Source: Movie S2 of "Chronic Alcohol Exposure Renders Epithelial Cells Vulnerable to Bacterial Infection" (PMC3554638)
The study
The authors grow Caco-2 human intestinal epithelial cells with 0.2% (v/v) ethanol daily for about two months, or with 0.2% water as control, and test how the cells behave as intact or scratch-wounded monolayers, with or without added bacteria.

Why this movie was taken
It films intact, unwounded, confluent monolayers with no bacteria added. Left panel: control (water-treated). Right panel: EtOH (long-term ethanol-treated). Grey is phase contrast, showing the cells. Red is propidium iodide in the medium, a nuclear dye that cannot cross an intact cell membrane; red marks dead or dying cells. The authors measured cytotoxicity as the total number of red-positive pixels per frame. One image every 15 min at 200× magnification; the printed clock (h:min:s) runs from 0 to about 25 h; playback is 15 frames per second. No scale bar is given. The two panels are separate cultures.

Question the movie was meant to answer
How much cell death is there over time in uninfected control and long-term ethanol-treated monolayers, and does it differ between them?

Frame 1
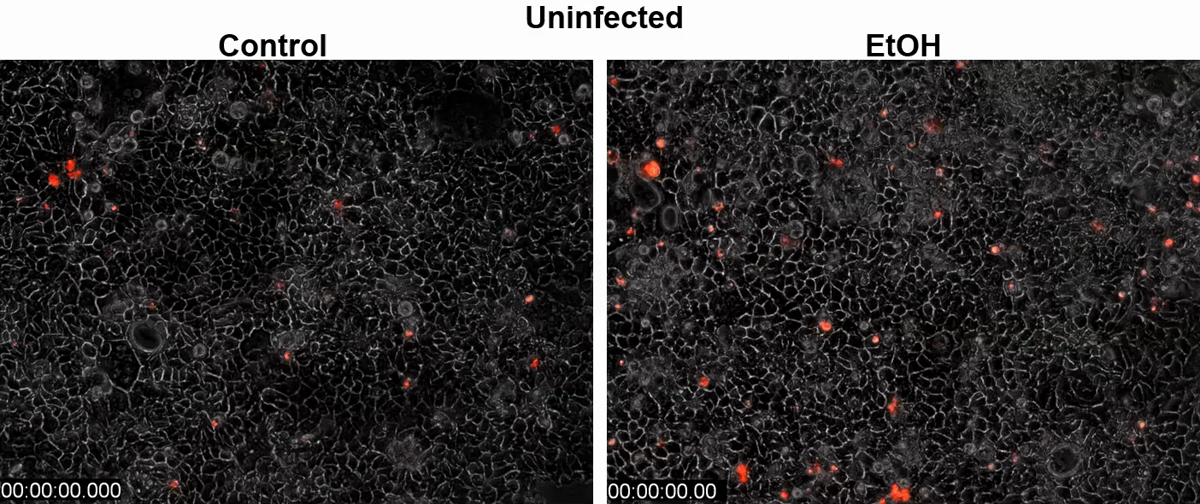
Caco-2 cells form a polarised epithelial sheet, and in both cultures they are packed edge to edge as polygons, with phase contrast brightening their shared borders. In Caco-2 and other epithelia, tight junctions and E-cadherin adhesions at these borders seal the sheet, while worn-out or crowded cells are extruded and their neighbours close beneath them, so some death is compatible with an intact barrier. Blurred, textured patches in both sheets are probably cells lifted out of focus, perhaps fluid-filled domes or piled-up cells; phase contrast alone cannot decide.

Propidium iodide enters only cells whose plasma membrane has failed, then brightens on binding nucleic acid. It therefore reports late death, whether primary necrosis or the end of apoptosis, and also stains corpses still stuck to the sheet. The experiment asks whether two months of ethanol, which in other work can stress mitochondria and loosen junctions, raises death without a wound or bacteria.

At time zero, both sheets look confluent, with no obvious gaps around dead cells. Propidium-positive cells are scattered singly or in small clumps, a small minority in each, but visibly more numerous in the ethanol-treated field. This is a starting load from earlier death in one field per culture, not yet a death rate.

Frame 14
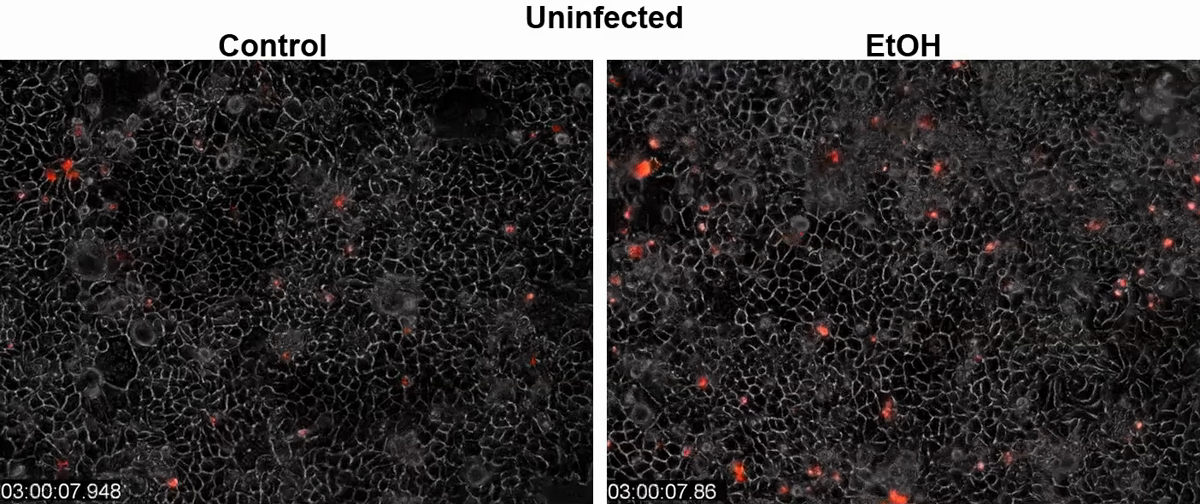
Both epithelia are losing cells one at a time while the sheets hold together. In the ethanol-treated culture, a cell near the large propidium-bright clump becomes positive at about 2 h and brightens over the next hour, as expected when a failed membrane lets dye reach nucleic acid. A few new positives also appear in control, so death there is not zero.

Older corpses fade too: one ethanol-treated cell's compact stain becomes diffuse and faint, and some control nuclei dim. They are probably breaking down, losing nucleic acid or lifting out of focus. Positive area therefore reflects new death minus lost stain, and the ethanol-treated field's higher load is still mostly carried over from the start.

Neighbours remain joined around the dead cells, with no spreading gaps. Rounded, fluid-like swellings come and go within hours, one emerging in control by 2 h and another collapsing in the ethanol-treated sheet. That fits small domes or vacuoles, where transported fluid collects and then escapes, though extruding cells remain possible.

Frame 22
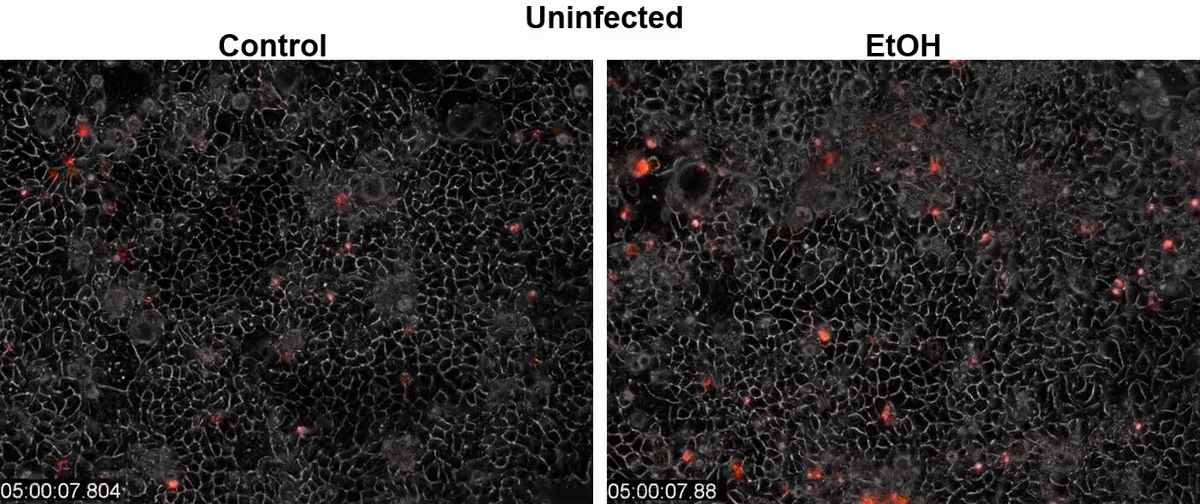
The epithelium seems to be still moving fluid while it sheds cells at a low rate. In the ethanol-treated sheet, a rounded swelling appears beside the large propidium-bright clump by about 3:45 and expands to a few cell diameters by 5:00, while the surrounding sheet stays joined. In control, a large swelling has flattened by 3:45 and others emerge later. In other Caco-2 cultures, salt and water pumped basally lift sealed cells off impermeable plastic as domes, which drop when fluid leaks out. That probably applies here, though a fluid-filled cyst or vacuole could look similar. The ethanol swelling stays propidium-negative apart from stained cells at its rim, so it is not simply a dying cell swelling.

Death continues cell by cell in both cultures. One control cell near the star-shaped group becomes brighter by 3:45 and stays positive. In the ethanol-treated sheet, a cell toward the lower left is clearly positive by 4:00 and stays so, and another right of centre is gaining stain. Meanwhile the star-shaped group and several ethanol-treated corpses fade, so new stain and lost stain roughly cancel. The ethanol-treated field still carries more, without a clear burst of new death.

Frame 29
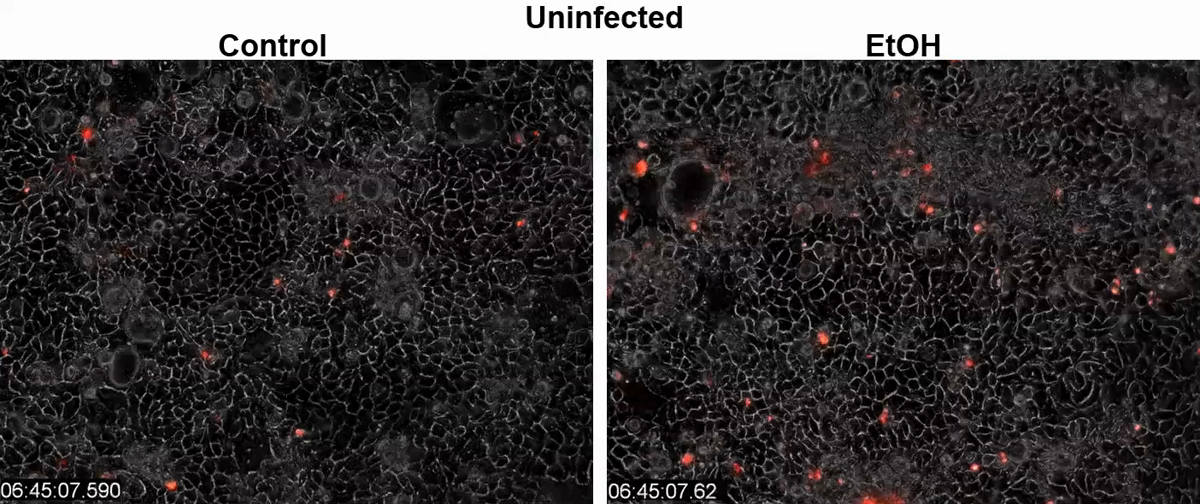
Fluid transport appears to be outpacing leakage beneath parts of both sheets. In the ethanol-treated culture, the swelling beside the propidium-bright clump enlarges gradually and is still intact at 6:45, about three hours after it appeared. In control, a new swelling emerges by about 6:15 beside an older one and widens over the next half hour. Sustained expansion favours a sealed, fluid-filled dome or cyst over a dying cell, and its appearance in both cultures suggests that long-term ethanol has not abolished local sealing and ion pumping, though neither is measured here.

Death begins to cluster in the ethanol-treated sheet. In a thick, textured patch near its top edge, where one corpse and two faint spots stood at 5:00, three cells are distinctly stained by 5:45 and stay so, and a neighbouring group starts to gain faint new members. Crowded or piled-up cells may be dying and staying trapped there, though corpses moving into focus could add to it. In control, one cell only faintly stained at 5:00 brightens by about 5:45 and stays positive, consistent with late membrane failure, while the star-shaped group fades further. Many weak signals step up or down together at 5:45 in both cultures, so imaging makes these changes look more abrupt than they are.

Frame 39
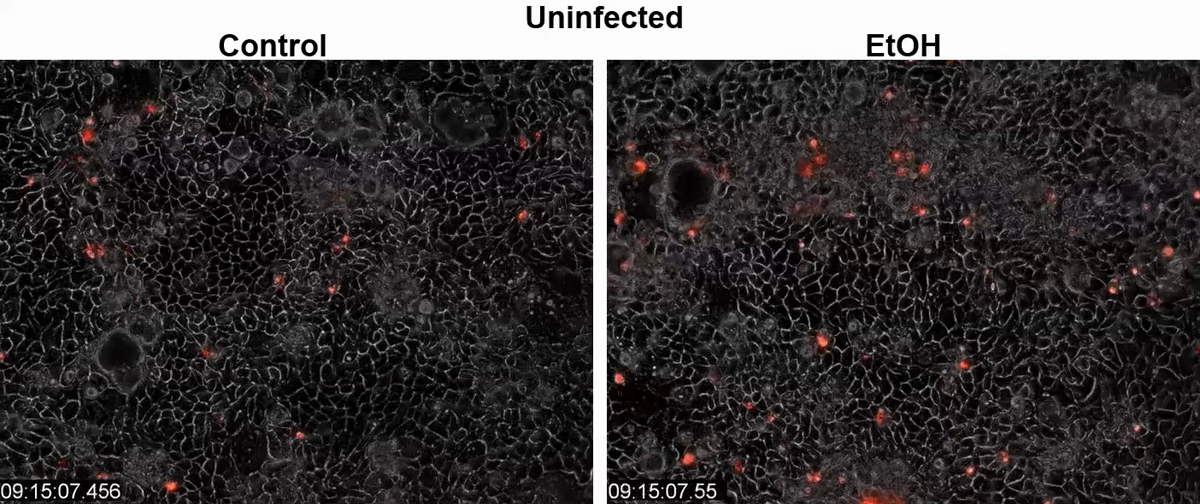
Cells are now dying at separate sites in both sheets. Near the upper left of the control sheet, one cell starts taking up propidium iodide by 7:15 and is bright by 7:30, and over the same half hour a small patch beside a faintly stained area becomes strongly positive. Both persist to 9:15, which fits membrane failure rather than flicker. In the ethanol-treated sheet, a cell at the left edge becomes strongly positive by about 7:45, and the two groups near the top edge keep gaining stain as faint members brighten one after another. Stained area there rises by about half between 6:45 and 9:15, while scattered corpses elsewhere fade. Neighbouring dying cells may share a local stress, such as crowding, or a thick patch may simply hold its corpses; the trigger is not visible.

The control swelling widens quickly until about 7:30, then changes little, as the one next to it becomes less distinct. Fluid may have passed between them, or the neighbour may have drained separately. The ethanol swelling also nears a plateau. If these are domes, leakage or wall tension now roughly balances pumping. Both sheets remain continuous.

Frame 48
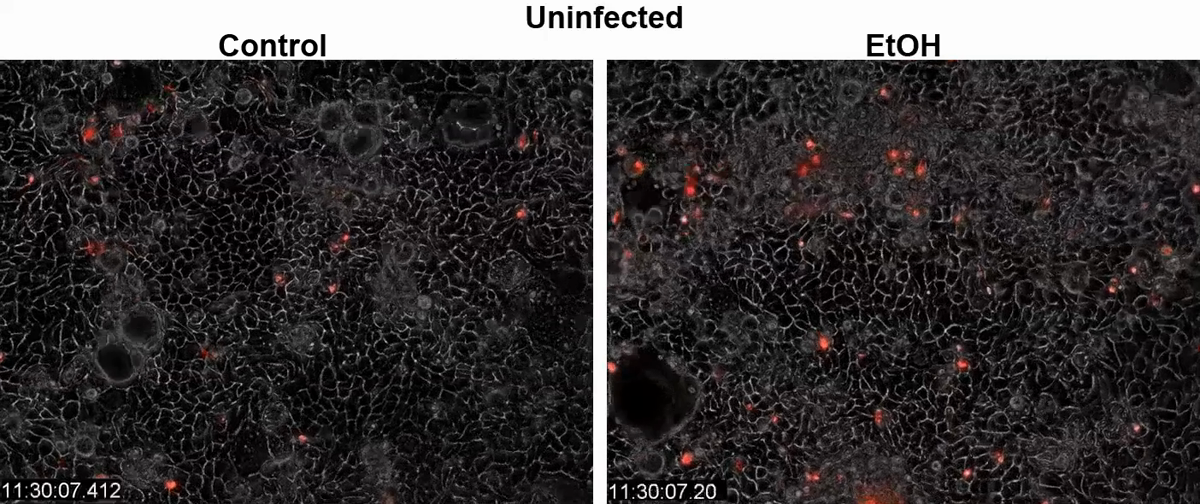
The ethanol-treated sheet loses its largest swelling abruptly: the one beside the propidium-bright clump is intact at 10:45 and gone by 11:00, with cell outlines back in its place. About seven hours of filling and plateau, then collapse within a single 15-minute interval, fit a dome whose seal gave way, letting fluid escape and the sheet settle. Meanwhile a dark, irregular patch at the sheet's lower left edge rounds up from about 10:00 into a larger swelling, so fluid probably still accumulates elsewhere.

Several propidium-bright spots appear where the collapsed wall stood. Some cells may have been damaged as it fell, but faint stain was already there, so corpses dropping into focus could explain much of this apparent rise. The two groups near the top edge, away from the collapse, hold the stain they gained earlier, and weak members of the right-hand group brighten further.

In control, the large swelling partly deflates around 10:45 to 11:00 and persists smaller, while its neighbour fills and a wall stays visible between them, as expected of separately sealed pockets. One cell near the upper left also brightens by 11:30; control death otherwise stays sporadic.

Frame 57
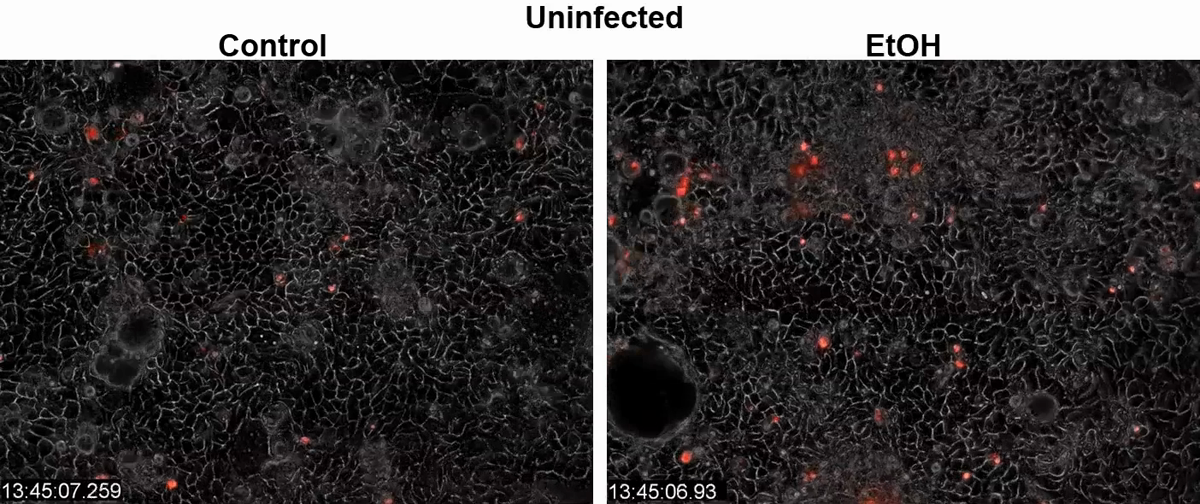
The ethanol-treated sheet keeps lifting at old and new sites while control mostly deflates. Where the large swelling fell at 11:00, a small rounded pocket is visible by 12:00 and a second forms lower down at about 13:30, clear by 13:45. Part of that site has probably resealed and begun to refill, so its collapse was a leak the epithelium could repair and not a lasting breach. The large swelling at the left edge loses its angular outline by about 12:45 and then changes little, as expected if filling pulled its wall taut and leakage or tension now balances it. Another small swelling emerges toward the lower right from about 12:15 and is clear by 13:00.

In control, the lower member of the paired swellings folds inward around 13:00 without disappearing, and the one near the upper right flattens. Partial fluid loss is the likely cause.

Death remains low. One control cell becomes positive by 11:45 and is still stained at 13:45, and another near the upper left gains faint stain, while other control stain fades. Propidium-positive spots at the ethanol-treated collapse site persist without spreading, giving no sign that the collapse set off a wave of death; the groups near the top edge keep their stain. Much of the small drop in stain after 11:30 occurs in both cultures at once, so imaging probably contributes.

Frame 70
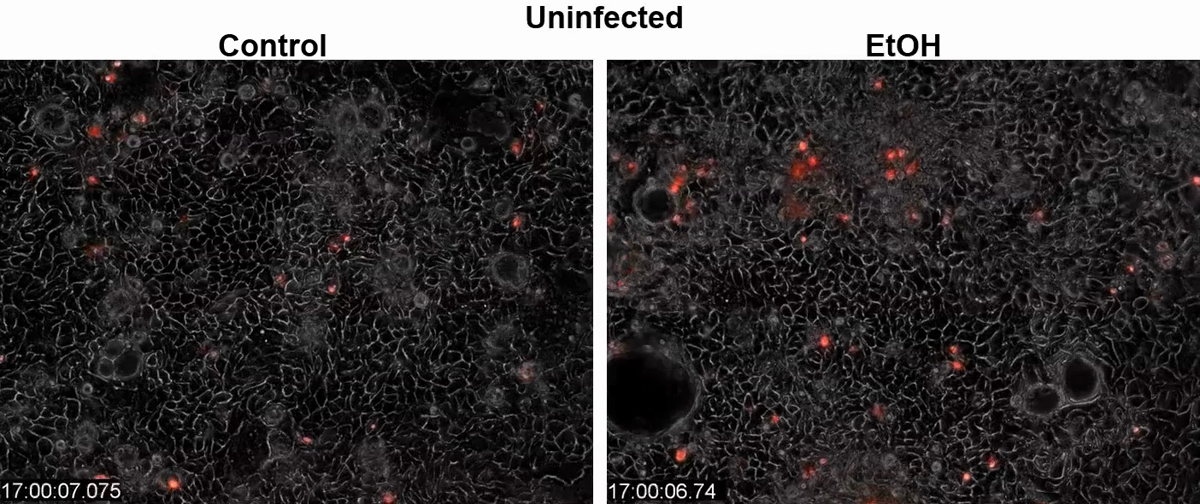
Both sheets still fill and drain local fluid pockets. In the ethanol-treated sheet, one emerges by 14:15 beside the small lower-right swelling, overtakes it by 15:15 and remains next to it at 17:00, with a boundary between them. At the site that collapsed at 11:00, the lower of the two small pockets grows into a round, sharp-walled swelling by about 16:00, though smaller than the one it replaces. Refilling within hours implies that neighbouring cells restored a seal there. Control forms one on its right side between 14:45 and 15:15. The upper member of the control pair lasts to 16:00 but is flat by 16:30, while its partner persists. Separate seals are the likely reason, with one dome leaking abruptly.

Control death stays sporadic: a lower-right cell takes up propidium iodide by 16:00 and stays positive, and stain increases near the upper left, where one topmost corpse may have shifted into view. In the ethanol-treated sheet, scattered corpses keep fading while the left-hand group near the top edge spreads, so the two groups there now hold nearly half of all stain. Its load is therefore being renewed locally, by new death or by corpses retained in a thick patch, without a sheet-wide wave.

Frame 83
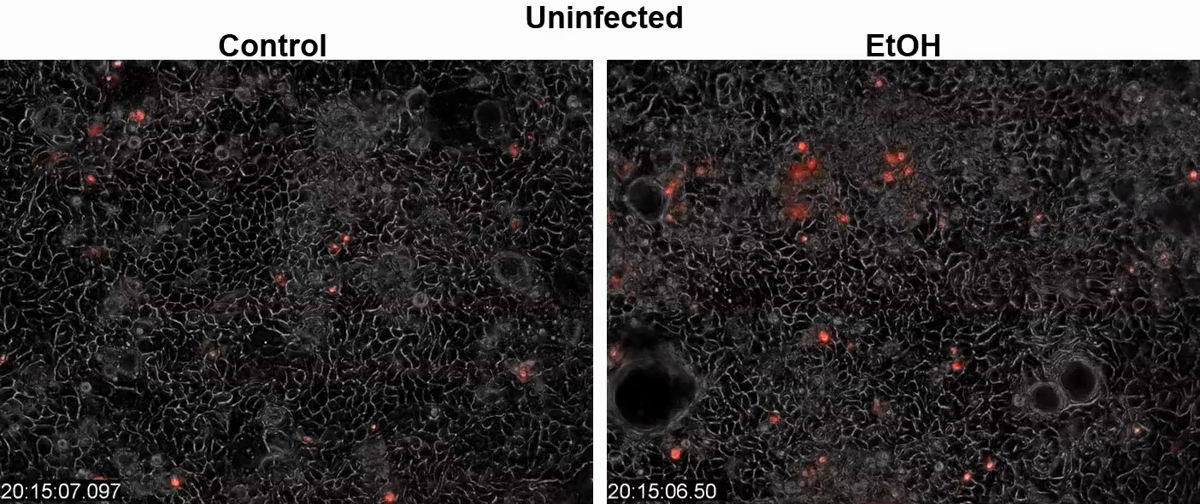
Pumping and leakage stay closely balanced in both sheets, so fluid pockets swell and slacken without the epithelium coming apart. The dark core of the large ethanol-treated swelling shrinks by about a quarter between 17:00 and 20:15, its wall showing texture at 18:00 and drawing inward, with brief partial recoveries on the way, while its lifted base hardly changes. Slow leakage slightly ahead of pumping would do this, unlike the earlier abrupt collapse, though wall movement through focus could contribute. The lower-right pair hardly changes, as expected if each pocket keeps its own seal.

In control, the right-hand swelling widens until about 18:00, then wrinkles and shrinks by 20:15, probably as fluid escapes. The remaining member of the lower-left pair flattens by about 18:00, while a rounded outline sharpens near the upper right by 19:15.

Neither sheet shows a surge of death. Control gains some stain near the upper left and lower right, but a corpse above the right-hand swelling fades. In the ethanol-treated sheet, scattered corpses fade or become diffuse, probably as nucleic acid is lost or debris lifts away, while a diffuse patch at the lower end of the left-hand top group brightens steadily from about 19:00. That fits membranes failing in an out-of-focus layer, with corpses rising toward focus as an alternative. The two top groups now hold well over half of that sheet's stain.

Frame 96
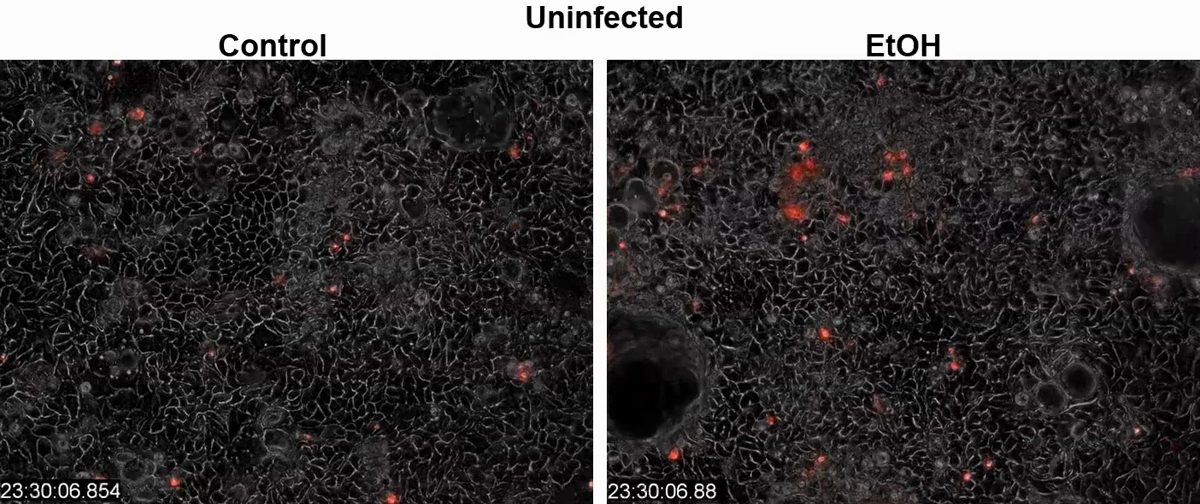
Fluid accumulation now lifts larger areas of the ethanol-treated epithelium. A broad swelling emerges at its right edge by 20:45, grows until about 22:30 and then nearly stops, while the large left-hand swelling broadens mainly between 21:45 and 22:30. These probable domes can enlarge only if their seals hold and pumping outpaces leakage, so long-term ethanol has not abolished either locally. The upper-left swelling, which had refilled at the site of the 11:00 collapse, is intact at 21:45 but slack by 22:30 and nearly flat by 23:30. That site has now filled and drained twice, while small neighbours persist, again suggesting separate seals.

In control, the upper-right swelling folds by 23:00 and becomes a broad, textured patch, probably after losing fluid; the right-hand one shrinks further.

Death stays local. In the ethanol-treated sheet, the patch at the lower end of the left-hand top group turns from a diffuse haze into a bright, compact spot, its total signal roughly doubling. Sharper focus alone should concentrate stain without adding much, so further membrane failure there is likely, though corpses settling into focus may contribute. One bright spot near the left edge may be a new death or a corpse carried into view. Some control stain fades. Neither the expansion nor the collapse brings a wave of death.

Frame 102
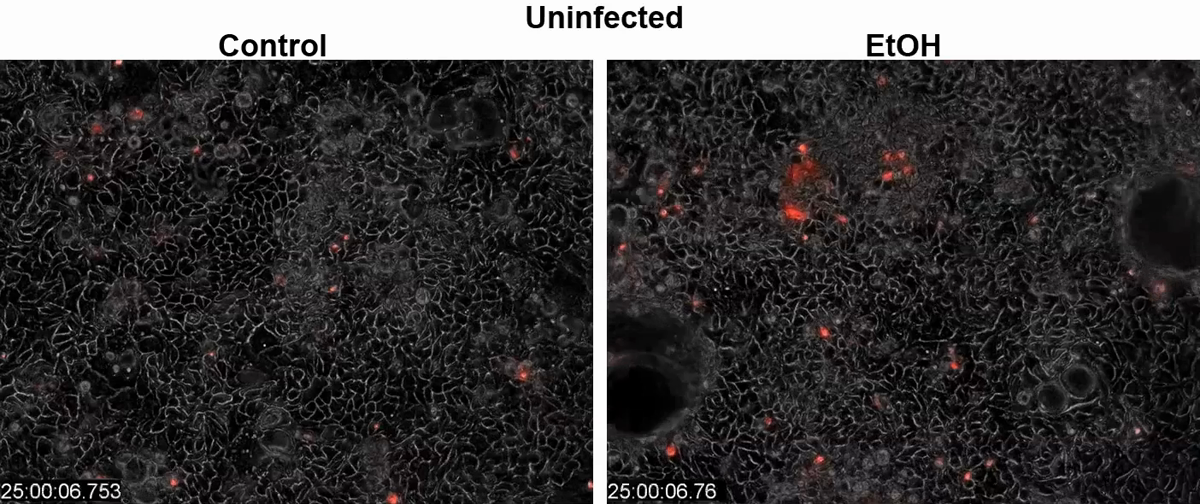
The epithelium ends the recording still sealed and still shifting fluid beneath itself. In the ethanol-treated sheet, the dark core of the large left-hand swelling rounds up and shrinks by about a third between 23:45 and 24:30 below a paler upper lobe, then roughly holds, while its lifted base stays wide. Its wall is probably sagging or folding as fluid redistributes; an adjoining second pocket is also possible. The right-edge swelling widens a little by 24:00 and then holds, so leakage or wall tension probably balances pumping again. The control patch near the upper right contracts slightly, consistent with further draining.

Death shows no late sheet-wide surge. One small control nucleus near the upper left becomes more distinct, and the ethanol-treated top groups stay bright, while weakly stained corpses in both sheets fade. Over 25 hours, control stain falls by roughly half. Ethanol-treated stain falls much less, but only because it moved: stain outside the two top groups falls by about 70%, while theirs rises about fivefold and now makes up roughly 70% of the total. The higher load is therefore not just a leftover from the start; it is renewed by clustered death, by retention of corpses in thick patches, or both. One field per culture cannot establish a treatment effect.

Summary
Caco-2 cells form a sealed, polarised sheet, and propidium iodide marks those whose membranes have failed. At time zero both sheets are confluent with scattered stained cells, more of them in the ethanol-treated field. Over 25 h new deaths appear in both: ethanol-treated cells by about 2 h, 4 h and 7:45, and control cells by 3:45, 5:45, 7:15-7:30, 11:45 and 16:00. From about 5 h, two groups in thick patches near the top of the ethanol-treated sheet gain stained members, and one brightens further from about 19:00. Scattered older corpses fade, probably through loss of nucleic acid or detachment, and no lasting gaps open.

Both sheets also raise and lose rounded swellings, probably domes filled by basally directed ion and water transport. In the ethanol-treated sheet, one grows from about 3:45, collapses between 10:45 and 11:00, partly refills from about 13:30 and flattens again by 23:30. Another rounds up at the left edge from about 10:00 and persists, a pair forms at the lower right by 15:15, and a broad one appears at the right edge by 20:45. Control swellings stay smaller and mostly flatten by 25:00. No collapse sets off a wave of death.

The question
The movie answers partly. Death is low in both monolayers: stained cells are a small minority at 0:00, 6:45, 11:30, 20:15 and 25:00, with no sheet-wide surge. In the paper's movie of monolayers with P. aeruginosa, stain rises more than fifty-fold in both cultures by 25 h. Here the ethanol-treated field carries more stain throughout, about 2.5 to 3 times control at 0:00 and at least 4 times at 25:00. The gap widens because control stain falls by roughly half while the ethanol-treated total falls much less. Most early corpses fade there too; its total is sustained by the two top groups, which grow from about an eighth to about 70% of its stain. Sites of lasting new stain number roughly 20 in control and somewhat more in the ethanol-treated field, too close to show a higher death rate. Clustered new death, slower clearance and refocused corpses are all counted as red area. Starting fields in other movies disagree: control and ethanol-treated stain are similar before P. aeruginosa acts, but higher with ethanol in the L. monocytogenes movie. One field per culture cannot establish a treatment effect; replicate pixel counts are needed.

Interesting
1. The largest late swellings are in the ethanol-treated sheet (11:30 to 25:00). Ethanol may alter ion transport, junction sealing or attachment to the plastic. In other work, dome formation is used as a mark of Caco-2 differentiation (PMC13263299), and short ethanol exposure up to 150 mM, above the roughly 34 mM here, left the Caco-2 barrier intact unless acetaldehyde was present (PMC5153649). That they are domes is likely; an ethanol effect is uncertain from one field. Test by confocal z-stacks, dome counts across replicates, ouabain to block the sodium pump, and resistance measurements on filters.

2. Swellings fill over hours but can collapse within 15 minutes, while neighbours persist, and one site refills and drains a second time. This suggests separately sealed pockets, sudden local leaks and resealing within hours. I am confident of the timing, less so of the cause. Test with faster imaging of a labelled junction protein and a fluorescent dextran tracer.

3. Stain in the ethanol-treated sheet becomes concentrated in textured patches near its top edge, while isolated corpses elsewhere disappear. Piled-up cells may trap corpses, or crowding there may kill neighbours. Total signal in one patch roughly triples between 17:45 and 25:00, which favours some new death over refocusing alone, with moderate confidence. Test with z-stacks, a live caspase reporter, and gentle washing to see whether the corpses detach.

